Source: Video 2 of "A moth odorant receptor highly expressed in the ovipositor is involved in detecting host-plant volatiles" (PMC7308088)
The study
The authors ask whether the egg-laying organ (ovipositor) of the female Oriental tobacco budworm moth, Helicoverpa assulta, takes part in detecting odours. They use gene expression, receptor tests in frog oocytes, electron microscopy, electrical recording from single sensilla (small sensory hairs) and egg-laying choice tests.

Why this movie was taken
It is an example of the single sensillum recording (SSR) set-up. A moth is held in a cut pipette tip with the abdomen protruding; the ovipositor is pushed out by gentle pressure and fixed with dental wax and Parafilm. A reference electrode is placed in the abdomen, and a sharpened tungsten recording electrode is inserted at the base of a sensillum on the ovipositor. In the experiments, humidified air flows over the ovipositor and odours are added as 200 ms pulses; whether any pulse is given during this clip is not stated. Single colour view, apparently through a microscope; no fluorescent marker is mentioned. No clock, frame interval or scale bar is given.

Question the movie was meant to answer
How is the recording electrode placed on the ovipositor, and do the electrode or tissue move during the clip?

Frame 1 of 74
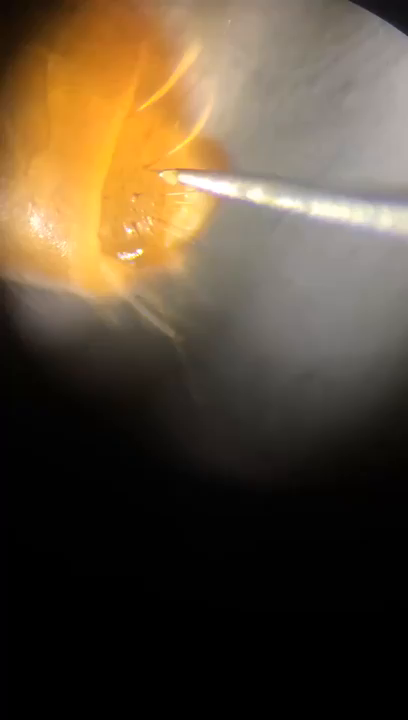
The ovipositor, the soft end of the female's abdomen, is held everted so that its hair-bearing surface is open to air and to an electrode. In a free moth, haemolymph pressure and muscles push it out to probe a plant and place eggs; here gentle pressure and wax replace that control. Folded, pliable cuticle carries long curved bristles and a field of shorter, finer hairs. The hawkmoth ovipositor has only 4–9 smell sensilla (PMC13086689), and in a grain moth the shortest ovipositor hairs are mere cuticular projections (PMC5240572). Most hairs here may therefore not be smell organs, and their form at this magnification does not reveal which are.

An insect olfactory sensillum is a hollow, porous hair. Odour molecules enter through the pores, cross the lymph and bind receptors on neuronal dendrites; the resulting current triggers spikes. A tungsten tip at the hair's base can pick up these spikes against the reference electrode in the abdomen. The experiment asks whether ovipositor neurons respond this way to odours.

The tip already lies against the hairy surface. Just beyond it is a dark mark, from which one line runs toward the thin end of the nearest curved bristle and another joins the electrode's dark upper edge. The mark could be a bristle's base, a shadow or the tungsten's finest taper, so the sensillum contacted is uncertain, and a single view cannot show whether the cuticle is pierced. Neuronal firing is invisible here. The abdomen is probably alive and may still contract, so later frames can test how firmly it is held.

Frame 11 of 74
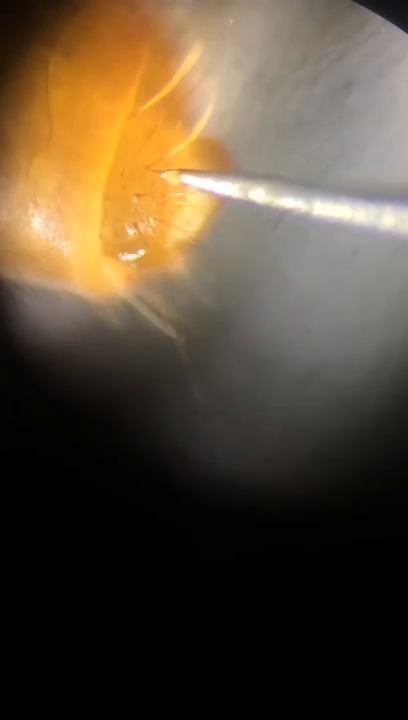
The ovipositor stays everted and shows no contraction, retraction or pumping. The cuticular fold, the long bristles and the fine hairs keep their spacing from one another and from the electrode tip. The slight shift carries tissue and electrode together, and the crease on the abdominal side sharpens as it does in a focus change, so neither indicates muscle activity.

Either the wax and pressure are overcoming any pull from the retractor muscles, or those muscles are quiet; the frames cannot separate these. The stillness matters because tugging at the hair's base could bend the cuticle, shift the tip within the lymph around the dendrites, or excite a touch neuron, and any of these could contaminate an odour recording. A steady tip fits a stable contact but does not prove one, and the sensory neurons could be firing or silent without any visible sign.

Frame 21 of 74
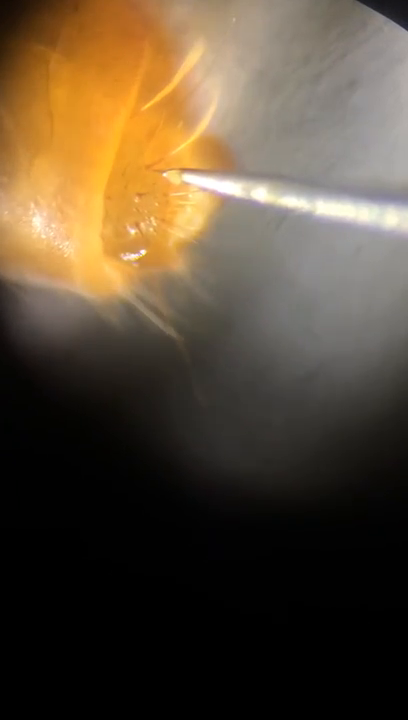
The ovipositor did not visibly change: it stays everted, and the electrode tip keeps its place beside the same dark mark. The cuticular fold and neighbouring bristles move only with the tip, as a whole-view shift. The faint hair-like line now visible on the abdominal side appears as the dark border of the view recedes there, so it is being uncovered rather than moving.

This adds evidence against slow relaxation as well as abrupt contraction. If the internal pressure supporting the soft tissue were falling appreciably, the fold would probably deepen and the hair field draw back toward the abdomen; neither happens. The long bristles also do not sway, so any airflow is too gentle to bend them visibly, though this cannot show whether air or odour is being delivered. Mechanical conditions at the recording site therefore look steady, while the neurons' activity remains unseen.

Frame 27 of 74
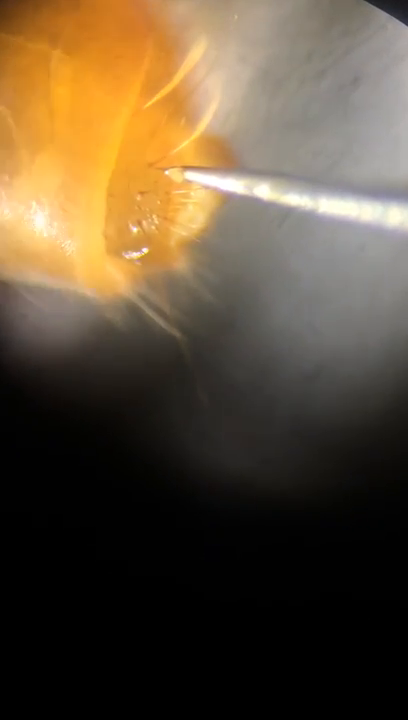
The ovipositor did not visibly change: it remains everted, and the fold, the bristle bases and the fine hairs beside the electrode keep their places relative to the tip. The abdominal side brightens abruptly at the end of the interval, but the cuticle there neither bulges nor pulls on the hair field, as haemolymph pushed in by a contraction would probably make it do. The dark edge of the view recedes at the same moment, so altered lighting or camera alignment explains the brightening. It also brings out the faint line noted earlier, as expected if that line is simply being uncovered.

The sensillum's base therefore shows no visible strain, which would favour a steady recording. Movements too small to resolve here could still disturb the tip, and the neurons' firing remains unseen.

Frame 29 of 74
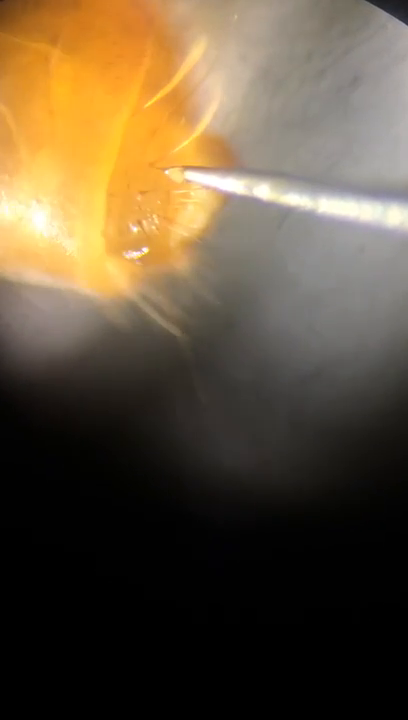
The ovipositor did not visibly change: it stays everted, and the abdominal cuticle behind the fold keeps its distance from the hair field and the electrode tip. Over these frames that cuticle brightens, its crease softens and its glare spreads and loses its fine speckle. The hair field and the underside bristles brighten in step, while the background beyond the electrode does not.

A weak body-wall contraction or a small shift of haemolymph could tilt shiny cuticle and spread its glare. It should also move the speckled patch or the crease relative to the fold, and neither moves appreciably. A spreading veil of reflected light that washes out detail is therefore the simpler explanation, although a tilt too slight to displace the surface cannot be excluded. No strain visibly reaches the sensillum's base, and nothing here reports whether odour neurons are firing.

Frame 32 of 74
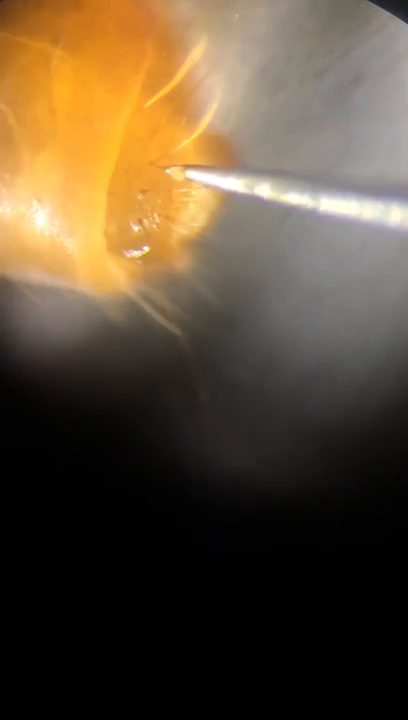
The ovipositor did not visibly change: it stays everted, with the fold's free edge, the hair field and the bristle bases all keeping their places relative to the electrode tip. Over these frames the glare on the abdominal cuticle shrinks and its fine speckle returns, while the whole view, including the background, dims slightly. The long bristles on the underside shift by no more than the flicker between neighbouring frames.

The speckle comes back in the same place, so the cuticle was hidden by glare rather than displaced. A brief, weak body-wall twitch followed by recoil of the elastic cuticle cannot be excluded, but nothing here requires it. Either way, no visible strain reaches the cuticle around the tip, so the electrode's position on the hair field remains steady.

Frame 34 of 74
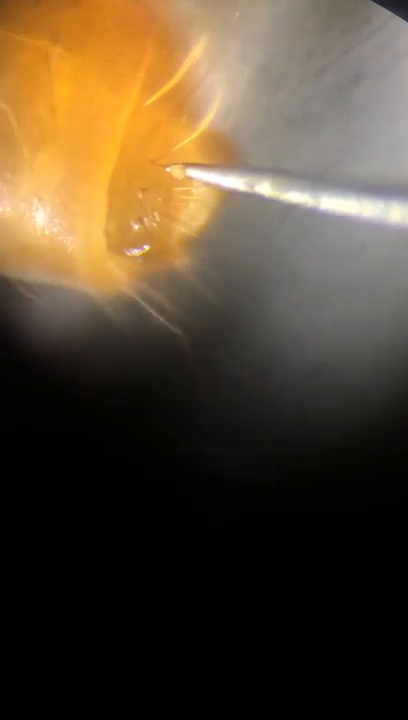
The ovipositor did not visibly change: it stays everted, and the electrode tip, the nearby hair, the fold's free edge and the long bristles shift together by a very small amount, keeping their spacing. A muscle pull or a change in haemolymph pressure would probably move the soft cuticle relative to the separately held electrode, and it does not.

One long bristle on the underside narrows from a broad, pale streak to a thin line, but its base and its far end stay put. A bristle bent by air or by movement of its socket should swing most at its free end, so a change in focus or lighting is the simpler explanation, especially as the background below dims too. The touch neuron that often serves such a bristle in insects therefore has no visible reason to be stimulated here, though this bristle's type is unknown and vibrations too small to see cannot be excluded.

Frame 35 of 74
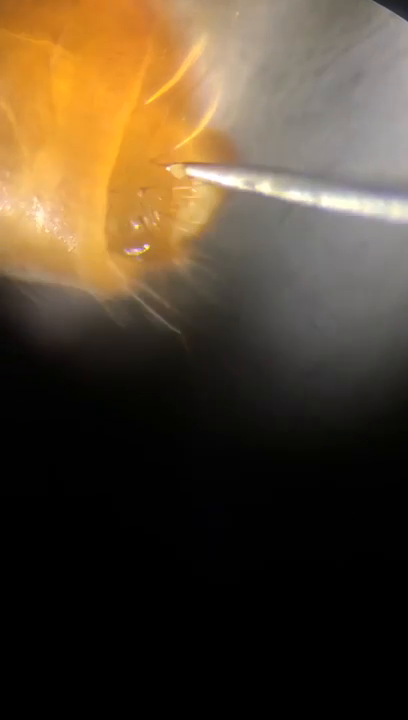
The ovipositor did not visibly change: it stays everted, and the fold's free edge, the fine hairs and the cuticle beside the electrode tip keep their spacing. Several underside bristles, the hairs at the ovipositor's margin and the creases on the abdominal side all become crisper together, while the bristles' bases and free ends stay in place. The underside and the abdominal cuticle dim at the same time, so reduced glare probably explains the sharper view. The rigid electrode's shaft also looks slightly narrower away from its tip, which no tissue activity could cause.

This supports the earlier reading that the long bristle's narrowing was not bending. The sharper view shows a second bristle lying nearly parallel to the long one, and neither shows a swing that would suggest airflow or socket movement. The soft cuticle therefore shows no sign of muscle pull or pressure change at the recording site, though the sensory neurons' firing remains unseen.

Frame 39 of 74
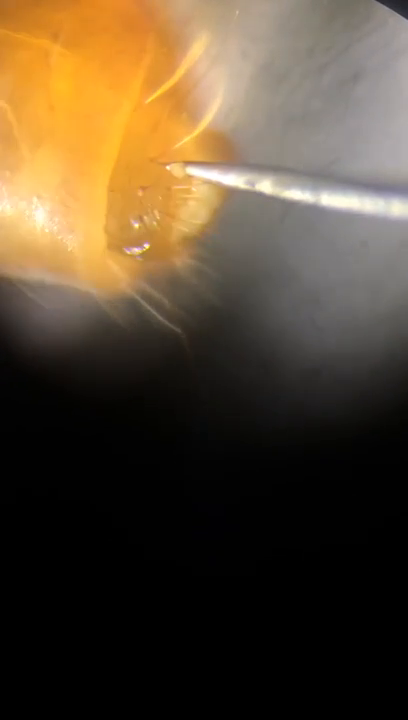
The ovipositor did not visibly change: it stays everted, with the electrode tip still beside the same dark mark and the fold's free edge, hair field and bristle bases keeping their spacing. On the abdominal side, the thin hair-like line and another fine bristle along the underside become clearer, while the upper part of the fold softens. Mixed sharpening and softening without displacement, together with slight brightening, fits a change in focus and exposure better than the cuticle stretching or flexing.

A retractor-muscle pull strong enough to matter would probably draw the fold over the hair field or slide the hairs away from the separately held tip; neither occurs. The underside bristles also keep their angles, so no airflow or twitch visibly bends them. The cuticle around the tip therefore still offers a steady base for recording, though sub-resolution vibration and neuronal firing remain unseen.

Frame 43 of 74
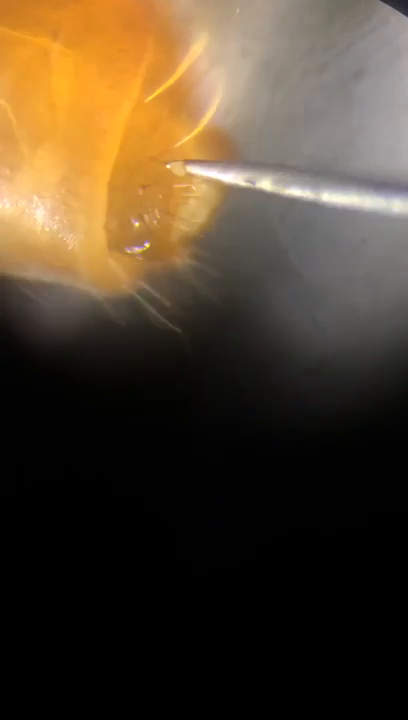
The ovipositor did not visibly change: it stays everted, and the fold's free edge, the fine hairs and the electrode tip keep their spacing through small shifts of the whole view. In the last frame alone, the second underside bristle and the abdominal creases sharpen abruptly, while bristle bases and angles stay put, so neither a muscle pull nor airflow is needed to explain it. The glare on the abdominal cuticle and the light reaching the underside drop at that same frame, and the background shifts along with the tissue, so a change of camera position and lighting is the simpler explanation.

Abdominal pumping would instead displace the soft cuticle against the electrode, and it does not. The cuticle around the tip therefore still shows no visible strain that would drag dendrites against the electrode or bend a touch hair. Contractions too weak to resolve, and the neurons' firing, remain unseen.

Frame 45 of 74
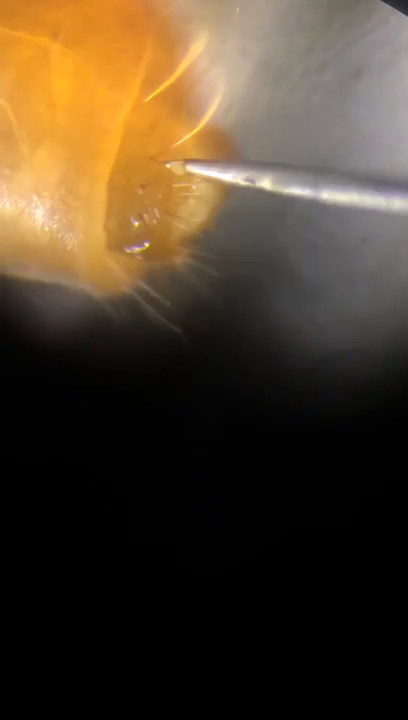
The ovipositor did not visibly change: it stays everted, and the fold's free edge, the hair field and the bristle bases keep their spacing from the electrode tip. In the last frame the dark mark beside the tip, the fine hairs on the organ's surface and those at its margin become crisper, while the background and the underside dim. The curved bristle nearest the electrode also seems to reach slightly farther at its thin end, but its shaft keeps its curve, so better visibility explains this more simply than bending by air or a muscle twitch.

The crisper view again comes with dimming, as expected if less reflected light is veiling the hairs. The cuticle around the tip shows no dimple or drag, though this cannot show penetration or neuronal firing.

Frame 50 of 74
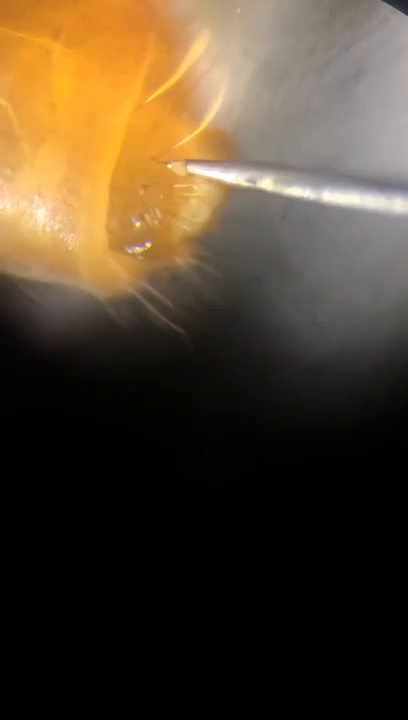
The ovipositor did not visibly change: it stays everted, with no contraction or retraction, and the electrode tip keeps its place beside the same dark mark. The fold's free edge, the curved bristles and the hair field edge very slightly outward, but the electrode tip goes with them, and so does the background behind the animal.

A rise in haemolymph pressure could push the soft tip outward, but it could not carry the background along, and the cuticle should then slide or dimple against the stiff, separately held electrode. The shift therefore belongs to the camera's view. The longest underside bristle now seems to extend farther at its thin end as the light on it recovers, yet its base and angle hold, so this is probably better visibility rather than bending.

The cuticle at the tip therefore shows no strain that would tug on dendrites or excite nearby touch neurons. Smaller pressure changes and the neurons' firing remain unseen.

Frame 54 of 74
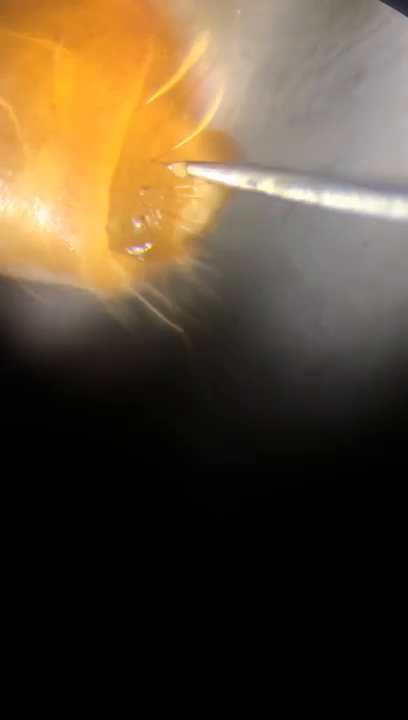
The ovipositor did not visibly change: it stays everted without contracting or retracting, and the electrode tip remains beside the same dark mark. In the last frame the abdominal cuticle brightens abruptly and the longest underside bristle sharpens while its neighbour softens, but their bases and angles hold. The rigid electrode's far shaft also broadens as its tip keeps its place against the hair field, so a focus and exposure change explains this better than muscle activity, although a very slight tilt of the electrode cannot be excluded.

Haemolymph pushed back by a body-wall contraction should bulge the abdominal cuticle toward the fold as it brightens, and the spacing between them holds. With no dimple or slide of the cuticle at the tip, the recording site still shows no strain that would disturb dendrites; their firing remains unseen.

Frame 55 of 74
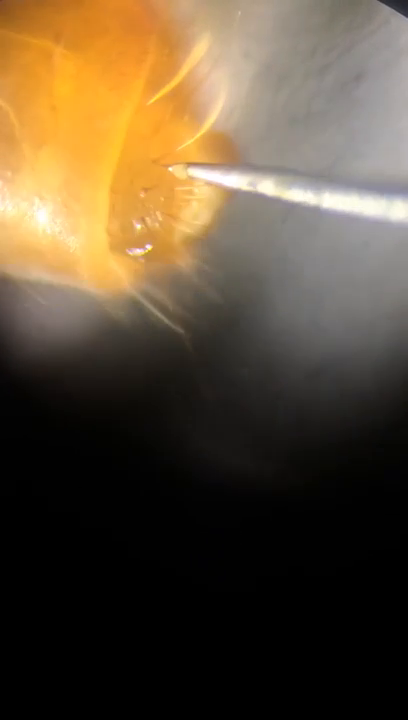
The ovipositor did not visibly change: it stays everted, and the fold's free edge, the hair field, the underside bristles and the electrode tip all drift together by a small amount, the largest single step seen so far. The background moves with them. A retractor-muscle twitch or pulse of haemolymph should move the soft cuticle against the separately held electrode, and no such sliding or dimpling appears.

The curved bristle nearest the electrode seems to lose its thinnest end, but its shaft keeps its curve, so fading sharpness explains this better than bending. It reverses the apparent lengthening noted at frame 45, which supports reading that as visibility too. The speckled glare on the abdominal cuticle also coarsens as the view brightens, without any bulge or new crease, so it is weak evidence for flexing.

The dark mark remains beside the tip, and the cuticle there shows no strain likely to disturb dendrites or a nearby touch neuron. Electrical contact and firing remain unseen.

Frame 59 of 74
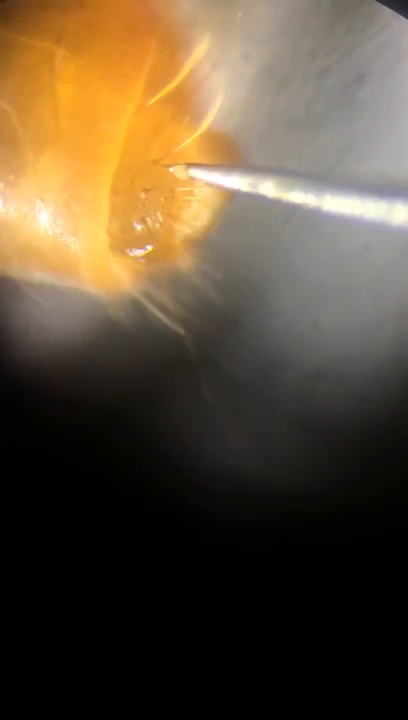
The ovipositor did not visibly change: it stays everted, and the fold's free edge, the hair field and the electrode tip keep their spacing through tiny shared shifts. The abdominal cuticle dims progressively away from the fold while its crease becomes clearer, but it neither bulges nor drags on the fold. The dark edge of the view advances slightly at the same time, so changing light or camera alignment explains this better than a body-wall contraction.

The curved bristle nearest the electrode narrows toward the end farther from the tip, while its other end stays put. The longest underside bristle shows a faint continuation beyond its usual visible end without changing angle. Neither swings as a bristle pushed by air or a twitch should, so they give no visible cause for touch-neuron firing. The cuticle beside the chosen hair still shows no dimple or slide, which fits steady mechanical conditions for its dendrites; electrical contact and firing remain unseen.

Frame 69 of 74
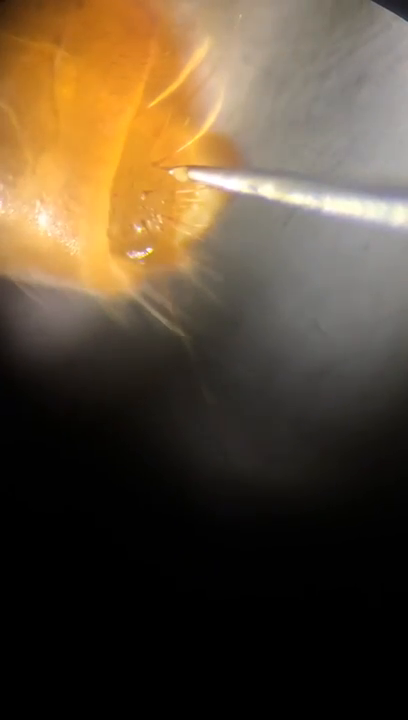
The ovipositor did not visibly change: it stays everted, with no probing, retraction or pumping. The fold's free edge, the curved bristles and the hair field drift together very slightly, and the electrode tip goes with them while the background and the edge of the view also shift, so the camera explains this better than a muscle pull.

The quiet itself may be physiological. In locusts, muscles driven from the last abdominal ganglion move the ovipositor valves rhythmically, and cutting the nerve cord starts this motor programme by freeing local circuits from descending inhibition (PMC8923821). A similar restraint in this moth would help keep the organ still, though wax and pressure could suffice.

Short pale hairs between the fold and the curved bristle become easier to see, as do dark specks on the fold, possibly tiny cuticular projections. None of these visibly sways. The cuticle at the tip still shows no dimple or slide, which favours a steady recording; electrical contact and firing remain unseen.

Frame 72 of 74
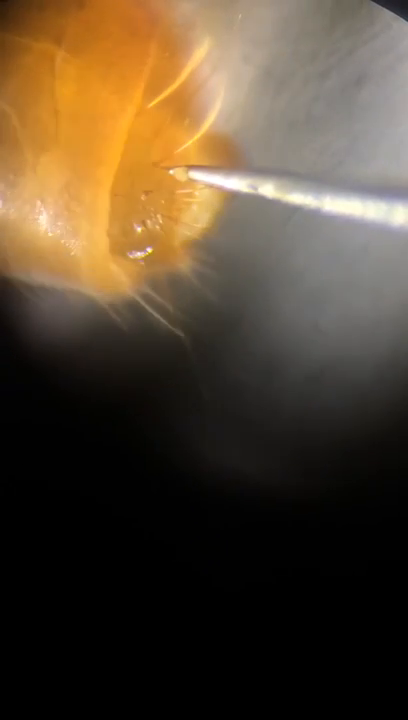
The ovipositor did not visibly change: it stays everted without retracting or probing, and the fold's free edge, the hair field and the hair beside the electrode tip keep their spacing.

In the last frame the underside bristles, a short dark hair next to the fold and the abdominal crease become crisper together. The faint continuation beyond the longest bristle fades slightly earlier, as the background dims. The two long underside bristles hold their bases and the angle between them. Air pushing on them, or cuticle flexing around their sockets, would probably tilt them by different amounts, so a focus or image-quality change is the simpler explanation.

The hair's base thus still shows no drag or dimple that would strain its dendrites, which fits a mechanically steady recording site. With no known frame interval, twitches briefer than the gap between frames could be missed, and neuronal firing remains unseen.

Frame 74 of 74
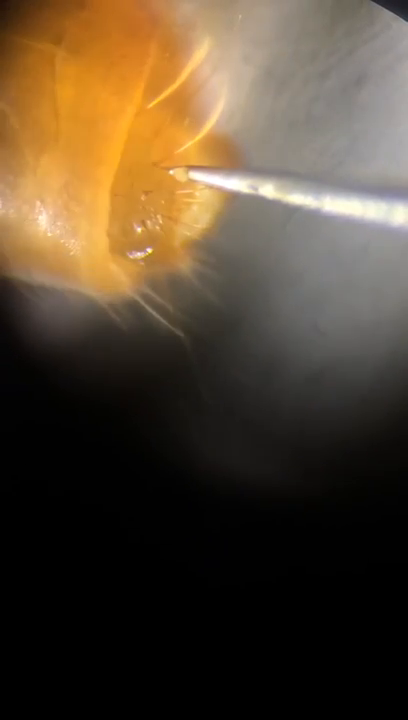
The ovipositor did not visibly change: it ends the clip everted, with the fold's free edge, curved bristles and hair field keeping their spacing from the electrode tip. On the abdominal side, the faint hair-like line fades and the cuticle dims slightly, but the crease beside it neither shifts nor deepens, so light or focus explains this better than a body-wall contraction.

The dark mark beyond the tip still joins the electrode's dark upper edge and points toward the nearest curved bristle. It could be the bristle's base, a shadow or the tungsten's finest taper, so the sensillum contacted remains uncertain.

Across the clip, the tip stayed within about a twentieth of a neighbouring fine hair's length of the same spot on the hair field. No visible muscle pull or pressure change moved the soft cuticle against the electrode. That would spare a sensillum's dendrites and touch neurons from gross strain, but only the electrical trace could show whether its neurons fire or respond to odour.

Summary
The female moth's ovipositor, everted and fixed outside the abdomen, exposes a field of fine hairs and longer bristles. In insect olfactory sensilla, odour enters through pores and binds receptors on dendrites; an electrode at the hair's base can pick up the resulting spikes against a reference in the abdomen.

No clock or frame interval is given, so times are frame numbers. The electrode is already against the hairy surface at frame 1, and the ovipositor stays everted through frame 74, with no visible probing, retraction or pumping. The whole view drifts by about half the length of a fine hair and partly returns. Tissue, electrode, background and the edge of the eyepiece field all shift, so the camera moved. The abdominal cuticle brightens around frames 27–30 and 54–56 and dims around frames 43–46. It keeps its distance from the fold, and the bristles look crisper mostly when the view dims, so these changes are most likely optical; a very weak body-wall twitch cannot be excluded. Neuronal firing was never visible.

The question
The movie answers this partly. The electrode approaches from outside the body, with its fine end on the exposed hair field just beyond the cuticular fold (clearest in frames 1, 29 and 74). The approach and insertion are not shown, and neither penetration nor the exact sensillum can be confirmed. The dark mark at the tip joins both the electrode's dark edge and a line toward the nearest curved bristle, so it could be that bristle's base, a shadow or the tungsten's taper.

Neither tissue nor electrode moves visibly against the other. The tip stays within about a twentieth of a fine hair's length of the same spot on the hair field. The far shaft shifts more against the hair field (frames 1, 43, 46, 74), but the background beside it shifts by nearly the same amount, so parallax or image distortion is more likely than a tilting electrode. Gross slippage is unlikely; finer vibration, movement in depth and electrical stability cannot be judged.

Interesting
1. Long bristles stand among and beside the finer hairs, so touch and chemical signals may arise close together when a female probes a plant. The two forms are clear, but their functions are a guess: a hawkmoth ovipositor has only 4–9 olfactory sensilla (PMC13086689), so most hairs here may not smell. Electron microscopy of pores and sockets, plus recordings during separate bending, taste and odour stimuli, would test this.

2. The pliable fold borders the hair field. Moth sex pheromone glands lie in the terminal abdominal segments, in a grain moth in the membrane between the eighth and ninth, and in *Helicoverpa zea* as a ring-fold (PMC5240572), so these hairs might be exposed to the female's own pheromone. I have low confidence that this fold is that membrane. Sectioning it, analysing its extract chemically, and recording from nearby sensilla with pheromone components would test this.

3. The organ stays quiet throughout. Restraint alone could explain this, or the nervous system may suppress egg-laying movements, as descending inhibition does in locusts (PMC8923821). I am confident of the visible quiet, but not its cause. Timed video with muscle recordings, before and after cutting the nerve cord, would separate these.

